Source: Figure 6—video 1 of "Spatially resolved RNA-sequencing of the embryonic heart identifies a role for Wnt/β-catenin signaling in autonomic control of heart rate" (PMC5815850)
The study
The authors map gene expression along the 2-day-old zebrafish heart, then test what Wnt/β-catenin signalling does in the heart by switching on its inhibitor Axin1 (fused to YFP) only in heart muscle cells, using a drug-inducible transgene system (doxycycline plus dexamethasone), and measuring heartbeat at 3 days post-fertilization (dpf).

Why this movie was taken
It is the control for a companion movie of an Axin1-expressing embryo. It shows a living 3 dpf sibling negative for mCherry and YFP, so without Axin1 induction; whether this embryo also received the inducing drugs is not stated. Single bright-field panel, no fluorescent marker. Lateral view, ventral to the left, anterior at the top. Embryos were mounted in 0.25% agarose with tricaine at 28.5 °C. Acquired at 150 frames per second, with playback set to the same speed; the 310 frames would cover about 2 s if none were dropped. No clock or scale bar is visible in the first and last frames.

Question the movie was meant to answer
How does the heart beat in a control embryo, in rate, rhythm and the relation between its chambers?

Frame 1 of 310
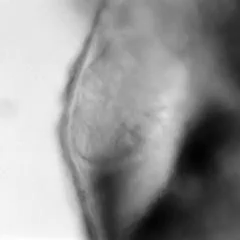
This is the two-chambered heart of a 3 dpf zebrafish embryo. Blood normally enters the thin-walled atrium from the sinus venosus, passes the atrioventricular canal into the thicker-walled ventricle, and leaves anteriorly through the outflow tract. In zebrafish generally, pacemaker cells at the venous pole start each beat. Excitation crosses the atrium, slows at the canal, then spreads through the ventricle, so the atrium empties while the ventricle is still relaxed and filling. Calcium entering each cardiomyocyte couples excitation to contraction. Because this sibling lacks induced Axin1, its rate, rhythm and atrium-to-ventricle order provide the reference for asking whether myocardial Wnt/β-catenin signalling shapes the beat.

Here the heart occupies much of the space behind the thin ventral body wall. The rounded chamber lying close against that wall, with a curved posterior border, is probably the ventricle; its breadth would fit a relaxed, filled state, but one frame cannot fix the phase. A small, darker looped structure at its dorsal-posterior edge may mark the atrioventricular region or part of the atrium. The dense material behind the chamber could be blood gathering at the venous pole, or out-of-focus tissue. Wall motion and the order of filling and emptying must settle these identities.

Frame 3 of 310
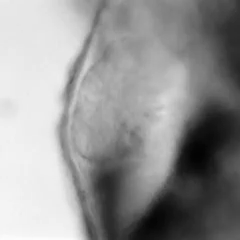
The heart shape changes only slightly here, and the first two frames are almost the same picture, so the change falls within one frame step. Judged from the companion movie's stated rate of about 250 beats per minute, these files run near 30 frames per second, which makes that step about 33 ms, roughly a tenth of a 3 dpf zebrafish beat. The change is local, which suggests working tissue and not drift of the whole embryo. The anterior-ventral wall of the presumed ventricle draws slightly away from the body wall, exposing a clearer strip of pericardial space, while its posterior-ventral corner and the body wall stay almost still. This could be the first shortening of ventricular cardiomyocytes as calcium engages their myofilaments, or passive displacement as the neighbouring chamber moves.

At the dorsal-posterior edge, the dark loop loses its open outline and its pale centre shrinks. If this is the atrioventricular canal, its walls or cushions may be drawing together, as expected when ventricular pressure begins to rise; blood cells shifting through the focal plane could look the same. Neither chamber has visibly emptied, so phase and sequence remain open.

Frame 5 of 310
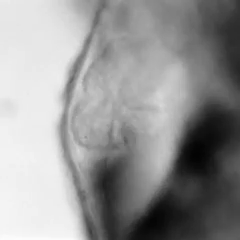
The presumed ventricle is now contracting. Its posterior border pulls anteriorly while its anterior-ventral wall retreats further and indents, and clear pericardial space opens around both as the body wall stays put. Inward movement from two sides favours active shortening over the passive displacement considered earlier, and the more distinct, thicker-looking wall fits cardiomyocytes shortening around a shrinking lumen. Calcium is not visible here, but its binding to troponin, which frees actin for crossbridge cycling, is the known trigger of such shortening. The chamber loses perhaps a seventh of its length in these two frames, about 65 ms at the frame rate inferred from the companion movie, a believable speed for the rapid part of ventricular systole.

At the dorsal-posterior edge, the loop's pale centre reappears as a narrow slit between darker walls, so my earlier suggestion of canal closure is not supported. The slit could be the atrioventricular lumen or a cleft between the chambers. A thin line emerging dorsally may be an atrial wall edge, but atrial filling cannot yet be judged.

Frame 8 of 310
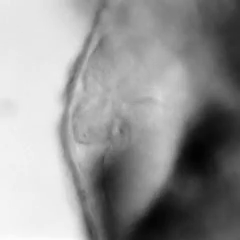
The presumed ventricle is still shortening, but much more slowly: its posterior border creeps only slightly further anteriorly over three frames, about 100 ms, and its ventral wall moves only slightly inward. This fits a later part of systole, when cardiomyocytes keep force on the lumen after the fastest shortening is over.

Just anterior to it, the heart's ventral margin bulges back toward the body wall and narrows the pericardial gap that had opened there. That is probably the outflow end filling with ejected blood, which would support both the ventricular identity and forward flow, although rotation of the twisting heart could also bring this edge into view.

The thin line dorsal to the slit rises anteriorly and bows. If it is atrial wall, the atrium may be filling as the ventricle empties, the expected alternation; the contracting ventricle could also be tugging it. The slit shortens while the dark spot beside it moves closer, consistent with the atrioventricular region being compressed, but valve closure is not resolved.

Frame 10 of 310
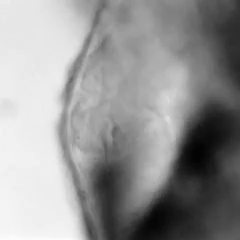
The presumed ventricle finishes contracting and begins to relax. Its posterior border first advances slightly further anteriorly, then reverses and ends up posterior to where this interval began. Its ventral margin also swells into the pericardial gap beside it. Expansion at both ends argues for early diastole over simple sliding: cardiomyocytes are probably clearing calcium into the sarcoplasmic reticulum and out of the cell, releasing crossbridges. From onset to reversal took about six frames, roughly 200 ms, with most of the shortening done in the first half. In another 3 dpf larva one ventricular systole lasted about 120 ms, and the ventricle then widened little until the atrium contracted [PMC8771564].

The slit opens into a teardrop, then stretches into a longer channel continuous with a dark line running posteriorly. If this is the atrioventricular canal, relaxation is drawing it out and perhaps opening it, though blood crossing it is not resolved; stretched atrial wall beside the ventricle would look similar. The thin dorsal line drops posteriorly and curves. As atrial wall, it could mark the atrium starting to empty, or the atrium being carried by the lengthening ventricle. The margin now swelling is ventricular and lies posterior to the stretch that bulged during ejection, which is still close to the body wall, so an outflow end filled with ejected blood remains possible.

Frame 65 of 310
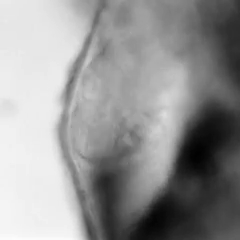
The heart keeps beating in the same pattern. The current pose matches the one nine frames earlier, and frame 10's shape returns at frame 64, as six equal beats would give. This suggests steady pacemaking at the venous pole. The companion heart, stated to beat at about 250 per minute, repeats every 7.3 frames, which sets the file near 30 frames per second. Nine frames are then about 0.3 s, or roughly 200 beats per minute. That is close to the plateau of about 210 reported in zebrafish embryos by 72 hours at 28 °C [PMC7005164].

The ventricle does about four-fifths of its shortening in four frames, about 130 ms, stays small for three more, and re-expands in two. As it shortens, the dorsal wall line rises and bows outward and a darker, probably blood-filled region widens beneath it, so that chamber is probably the atrium filling. As the ventricle lengthens to the current frame, the bowed outline retracts and the dark region shrinks to a compact loop. Atrial contraction is therefore probably pushing blood into the relaxing ventricle, one-to-one, the alternation expected from conduction delay at the canal. The loop is probably contracted atrium plus canal; valve leaflets are unresolved.

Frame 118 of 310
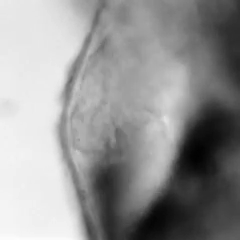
The heart has kept the same rhythm and chamber order: frame 110 nearly reproduces frame 65, as five nine-frame beats would, and the current pose nearly matches frame 109. I see no skipped or extra beat, which fits a stable venous pacemaker driving both chambers one-to-one.

The latest beat strengthens the atrial identification. As the ventricle shrinks, the dorsal wall rises gradually, then arches into a broad thin dome at frame 117, when the ventricle is smallest and the pericardial space behind it widest. By the current frame the dome has sunk, while the ventricle's posterior border extends back toward its filled position. These opposite changes probably reflect atrial cardiomyocytes contracting and pushing blood into the relaxing ventricle; elastic recoil may help. The slit between the chambers fits an atrioventricular canal, but blood crossing it and valve leaflets remain unresolved. The beats are evenly spaced to within a small fraction of a frame, so uneven sampling is unlikely to be what makes filling so much briefer than the emptied phase. The ventricle probably does wait, small, until the atrium contracts.

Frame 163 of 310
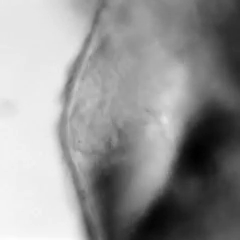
The heart keeps the same beat: the filling ventricle and sunken atrial dome closely match their state five nine-frame cycles earlier, and frame 154 falls at the same phase. Small differences around the slit fit slight variation in sampling or beat timing. Neither chamber dilates progressively and the pericardial space does not widen between matching phases, so excitation and calcium cycling are probably reproducible from beat to beat.

In the latest cycle, the ventricle is fullest when the atrium is a compact loop. As it empties, the atrial wall rises into a dome, and a second, ventricle-facing edge extends posteriorly. At frame 162 both edges outline a full atrium beside the smallest ventricle. Ventricular shortening may help draw venous blood into the relaxed atrium by freeing pericardial room.

The long channel described around frame 10 is therefore more likely stretched atrial wall and the cleft between chambers than a canal drawn open by ventricular relaxation.

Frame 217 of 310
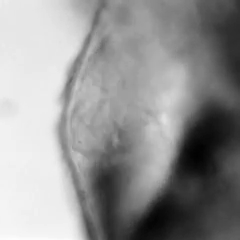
The heart holds its rhythm and chamber order. After six more nine-frame cycles, the ventricle is again filling beside a sunken atrial dome, as at frames 163 and 208, with only slight differences around the slit. With no lasting dilation, weaker stroke or dropped beat, venous pacing, one-to-one conduction and calcium cycling are probably unchanged.

The latest beat sharpens the ejection phase. At frame 209 the ventricle is fullest and the atrium is a compact loop; by frame 210 ejection has begun, and the heart's anterior-ventral margin stands furthest back from the body wall. Over the next frames the posterior ventricle shortens, yet that anterior margin returns toward the body wall, while a separate gap deepens just posterior to it, where the ventricular wall draws in. Opposite movement of neighbouring margins supports an outflow end filling with ejected blood. In fish generally the outflow tract contains a compliant, non-contractile chamber that buffers the ventricular pulse [PMC8596013]. Twisting of the looped heart remains an alternative, since neither blood flow nor outflow walls are resolved.

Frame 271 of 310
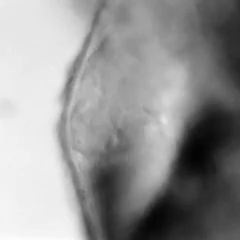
The heart keeps its rate, nine-frame rhythm and chamber order through six more cycles, with the ventricle again refilling beside a sunken atrial dome. The small differences around the slit are no larger than those between neighbouring beats. Neither chamber has enlarged and the stroke is not visibly weaker, so one-to-one conduction and calcium cycling are probably holding steady.

The latest beat adds evidence that blood alternates between the chambers. At frame 263 the full ventricle has a darker posterior interior, probably from light-absorbing red cells. As its wall draws in, that interior turns paler, while the area beneath the rising atrial dome becomes a broader, more uniform grey by frame 270. Changes in tissue thickness or focus could contribute, since individual cells are not resolved.

As the ventricle withdraws, a short dark edge also appears posteriorly at frames 267–269, then lines up with the atrium's ventricle-facing border. This is probably atrial wall extending toward the venous inlet, which supports placing the venous pole near the dense material there.

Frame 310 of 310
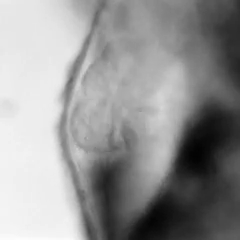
The ventricle is early in another ejection as the recording ends, and the heart has kept its nine-frame rhythm through four more cycles. Frame 307 repeats the refilling pose of frame 271, and the current pose closely matches frame 301. The ventricle is fullest at frame 308, then draws its posterior border anteriorly while its dark interior pales, probably as cardiomyocytes expel blood. Dorsal to the slit, a rounded lobe becomes distinct, consistent with the relaxing atrium starting to refill.

Across the movie, roughly 34 beats show alternating chambers, with no missed beat or progressive dilation. For this control, that supports steady venous pacing and one-to-one atrioventricular conduction, although electrical activity and calcium are inferred. With the time base taken from the companion movie's stated rate, the 310 frames span about 10 s and the heart beats about 200 times per minute. Each frame then covers about 33 ms, too coarse to measure the conduction delay or small beat-to-beat changes. The Axin1-expressing heart in the companion movie beats about a fifth faster, but one embryo of each kind cannot show what Wnt/β-catenin signalling contributes.

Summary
This heart is a two-chambered pump. Venous pacemaker cells normally start each beat, excitation crosses the atrium and slows at the canal, and calcium then drives ventricular shortening. Over 310 frames the heart completed about 34 beats, each close to nine frames long. In each cycle the probable atrium collapses as the ventricle fills (fullest at frames 209, 263 and 308). The ventricle then draws its posterior wall anteriorly while the atrial wall rises into a dome (frames 117 and 162).

The kymograph, which follows the ventricle's posterior-ventral border, shows nearly the same excursion throughout, with no missed beat, weakening or dilation. This fits steady pacing, one-to-one conduction and reproducible calcium cycling, although electrical activity and calcium were not measured.

At the nominal 150 frames per second the rate would be about 1,000 beats per minute, which is not credible. The companion heart, stated to beat at about 250 per minute, repeats every 7.3 frames, so both files probably hold about 30 frames per second. This movie then spans about 10 s.

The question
The movie answers this largely, with help from its companion. Rhythm is clear: the kymograph shows evenly spaced beats, and poses recur at frames 65 and 110, and at frames 163, 208, 217 and 271. Chamber relation is fairly clear: the probable atrium and the ventricle change size oppositely, one-to-one (frames 109–118, 154–163 and 263–271), although valves and blood crossing the canal are unresolved. Rate is about 200 beats per minute, if the companion's stated rate is right and both were recorded alike. That is close to the plateau of about 210 reported in zebrafish embryos by 72 hours at 28 °C [PMC7005164]. The Axin1-expressing heart is about a fifth faster, but more embryos, and knowing whether this control received the drugs, are needed to assign a cause.

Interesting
1. The ventricle does most of its shortening in three to four frames (about 100–130 ms), stays small, then refills in about two frames (about 65 ms) as the atrium collapses. This recurs in every kymograph beat. Filling may depend strongly on atrial contraction: in other zebrafish larvae the ventricle widened little until the atrium contracted [PMC8771564]. Confidence is moderate, because one wall position is not volume. Timestamped light-sheet imaging of both chambers would test it.

2. The anterior-ventral margin returns toward the body wall as the posterior ventricle shortens (frames 210–216), while a gap opens just posterior to it. The outflow tract may be distending and storing ejected blood elastically, or the heart may be twisting. Confidence is low to moderate. Labelled outflow wall and red cells would separate these.

3. The atrium expands into space freed by the ventricle (frame 162), so ventricular contraction may help draw venous blood in through the shared pericardial space. Yet the atrial wall keeps rising after the ventricle has almost stopped shortening (frames 213–216), so suction is unlikely to be the only driver; venous pressure probably contributes. Inflow could be measured before and after opening the pericardium, or during brief optogenetic arrest of the ventricle.

